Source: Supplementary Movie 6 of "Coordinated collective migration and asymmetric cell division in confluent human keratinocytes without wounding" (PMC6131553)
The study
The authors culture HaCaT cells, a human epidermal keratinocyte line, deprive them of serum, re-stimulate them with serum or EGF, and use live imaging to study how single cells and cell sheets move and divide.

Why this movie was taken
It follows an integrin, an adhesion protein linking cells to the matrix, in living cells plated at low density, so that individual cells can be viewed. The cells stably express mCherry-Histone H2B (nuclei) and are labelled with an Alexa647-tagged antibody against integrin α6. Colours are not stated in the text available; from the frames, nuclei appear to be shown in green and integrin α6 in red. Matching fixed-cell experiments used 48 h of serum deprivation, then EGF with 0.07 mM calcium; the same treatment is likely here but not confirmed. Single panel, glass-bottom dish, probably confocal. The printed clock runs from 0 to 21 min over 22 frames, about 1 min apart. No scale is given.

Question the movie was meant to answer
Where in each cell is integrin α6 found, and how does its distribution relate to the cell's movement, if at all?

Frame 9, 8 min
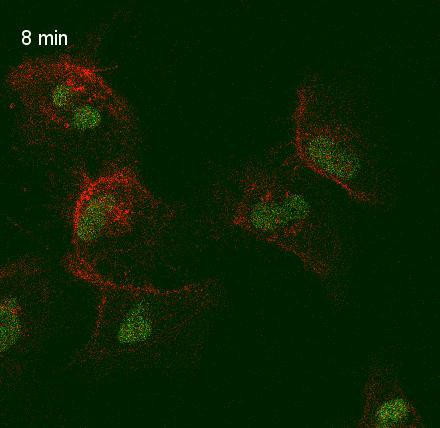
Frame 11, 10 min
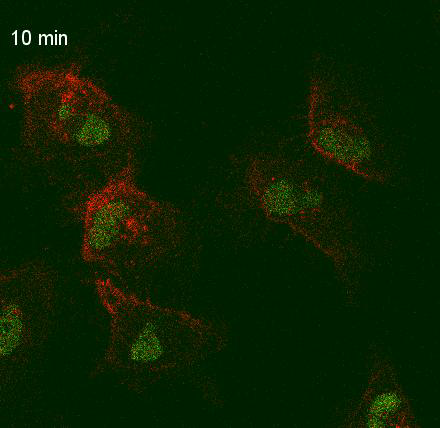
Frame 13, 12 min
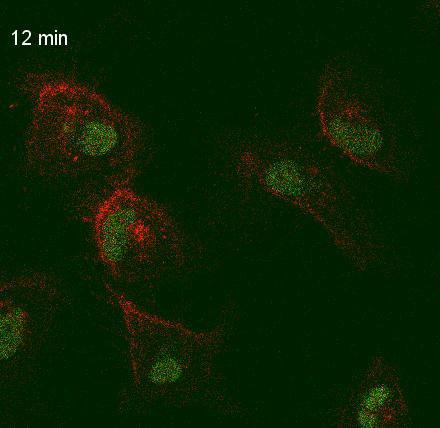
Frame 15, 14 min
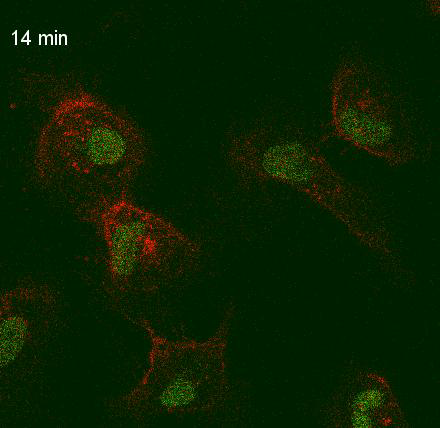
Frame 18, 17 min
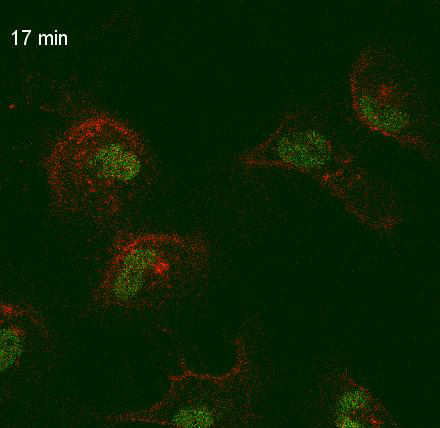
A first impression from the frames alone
Α6-rich apex forms toward a neighbour, its tether breaks, and the cell then turns away. Seen: an α6-rich apex builds on the flank facing the uppermost cell by 8-10 min, becomes a thin strand at about 14-16 min, and is gone at 17 min. The rear becomes a smooth arc, and the nuclear path swings from sideways to directly away from the neighbour. Established: contact inhibition of locomotion includes repolarisation away from a contact. Inference: α6 loaded at a contact site may mark the future rear, so a neighbour could set the direction. Loss of a mechanical restraint could give the same turn without any role for α6.

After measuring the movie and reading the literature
Cell seems to turn before its tether breaks
In one skin cell, tied by a thin strand to a neighbour, the turn away from that neighbour appears to begin before the strand breaks, and the integrin-rich edge was already on that side beforehand, so the movie gives no sign that integrin gathered at the contact steers the cell.

Nothing here tests cause: there is one cell, one strand break and one turn, without perturbation. What can be tested is the order of events and where the integrin was.

A crawling keratinocyte (A) carries a crescent of integrin α6 along its trailing side. The first reader saw it sharpen into a point facing an upper neighbour (U), thin into a strand, break, and the cell then turn away, and proposed that α6 loaded at the contact marks the future rear.

The shapes are real. The point forms at frames 8-11, a strand joins A and U until frame 17, and by frame 18 the rim is an arc. The A-U path signal is 28-32 while joined and about 15 later, against 3-8 for a non-touching pair in nearly all frames. Heading swings from -36° to -86°, ending away from U, without stage drift.

The stated order is unlikely. A gradual turn fits best and starts near frame 10; no resample, of 400 or of 300 with position jitter, starts it at frame 17 or later. About 50-60% of it is present while the strand is attached. Against this, an abrupt-turn fit, though poorer, falls at frame 17 with a range of 13-18 that includes the break. A role for the break is therefore improbable rather than excluded.

The α6 idea fares badly. That flank was brightest in frame 1, before contact; its absolute signal fell during contact, although its share relative to the left rim rose modestly, and it was clearly dominant only after release. Similar α6-rich points occur on two other cells where no neighbour is visible. Of three cell-sides with an α6-rich contact point, one turned; a cell with an α6-poor side turned 81°. That cell turns repeatedly, so turns of A's size are not unusual here.

What remains is a turn with at least three unseparated causes: contact with U, fading contact with the lower cell L over the same frames, or a spontaneous turn. U keeps following rather than recoiling. That attachments pull the α6-bearing rear rim into points is my inference.

The paper uses β4/α6 as trailing-edge markers and cites this movie for that; I found no analysis of tethers or turns in the text passages, Figs. 2 and 4, or the supplements. Neural crest cells form protrusions away from a contact before separating, whereas hemocyte repulsion is linked to tension release. One confounded event adds little to either. A test needs many collisions with contact onset, break time, heading and rim α6 scored separately.

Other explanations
R1. Contact with U triggers the turn, as in contact inhibition, no α6 role (about 0.25; compatible with the best reading of the rim). For: A-U signal rises at frames 8-9, ramp onset about frame 10, final heading away from U. Against: onset uncertainty (5-15 with jitter) also allows a start before contact; U's front meets A's flank, yet U does not stop or reverse (nuclear separation 93 px at frame 12, 121 px at frame 22).

R2. Release from lower cell L frees A's lower edge (about 0.25; overlaps R1). For: A-L signal falls from 28-33 (frames 1-7) to 13-14 (frames 13-15) and 6-8 (frames 16-17), and A moves into the space L leaves. Against: the sharp loss is later than the median onset. R1 and R2 cannot be separated.

R3. Break of the A-U tether causes the turn (about 0.1). For: the abrupt-step fit falls at frame 17 with range 13-18. Against: that fit is poorer, and 0 of 400 and 0 of 300 ramp resamples start at frame 17 or later. The break may still permit the last 20° and the arc.

R4. α6 loaded at the contact marks the future rear (about 0.07). Against: α6 pre-dates contact; only 1 of 3 α6-rich contact sides turned; the α6-poor side M turned 81°. For: ratio rise during contact. Tiny sample; M turns repeatedly anyway.

R5. Spontaneous turn, contacts incidental (about 0.3; overlaps the best reading). For: M turns up to -68° near frame 16 with no contact break scored. Against: coincidence with two contact changes.

R6. Drift, bleaching or repeated frames (under 0.05): checks speak against.

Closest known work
PMC5988567 (opened, passages; neural crest) is the nearest: cells form protrusions away from the contact, the contact narrows under tension, then cells separate. Same: redirection before separation. Differs: N-cadherin and focal adhesions, head-on collisions, many cells, laser ablation.
PMC4398973 (opened, passages; Drosophila hemocytes): tension builds across a contact and its release orchestrates repulsion, with immediate recoil on separation. Differs: lamella-to-lamella collision, actin measured, no α6. It supports a break-driven response in another cell type, against my order.
PMC10881163 (opened, passages; human keratinocytes): Cdc42 stabilises the trailing edge and directional migration. Same: rear state matters for direction. Differs: no α6 or contact result in the passages read.
PMC6131553 (source, opened): α6/β4 as trailing-edge marker in the same cells.
PMC4552721, PMC7438003, PMC9301336: search openings only.
Left as new: one confounded HaCaT event with α6 labelled; no new principle.

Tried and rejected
Watershed body segmentation merged A with L at frame 7 and cut straight edges at the U contact; centroid headings jump by up to 86° there, so they are only a weak check. Automatic tracking of U failed from frame 12 and its nucleus is two-lobed around frames 6-12, so neighbours use hand-linked centroids from a check. Directional edge extents before frame 12 are contaminated by L and not used. Annulus sectors include the bright perinuclear cluster and were not used to place the rear. The debris finder jumped to the printed clock in frames 8, 10 and 11. The background box in a check was entered by a cell in frames 1-8, so A-M is the control. An abrupt-step turn model fits less well than a ramp but is reported because it places the change next to the break. No isolated-cell turning rate could be made: the movie has few cells, all near neighbours.

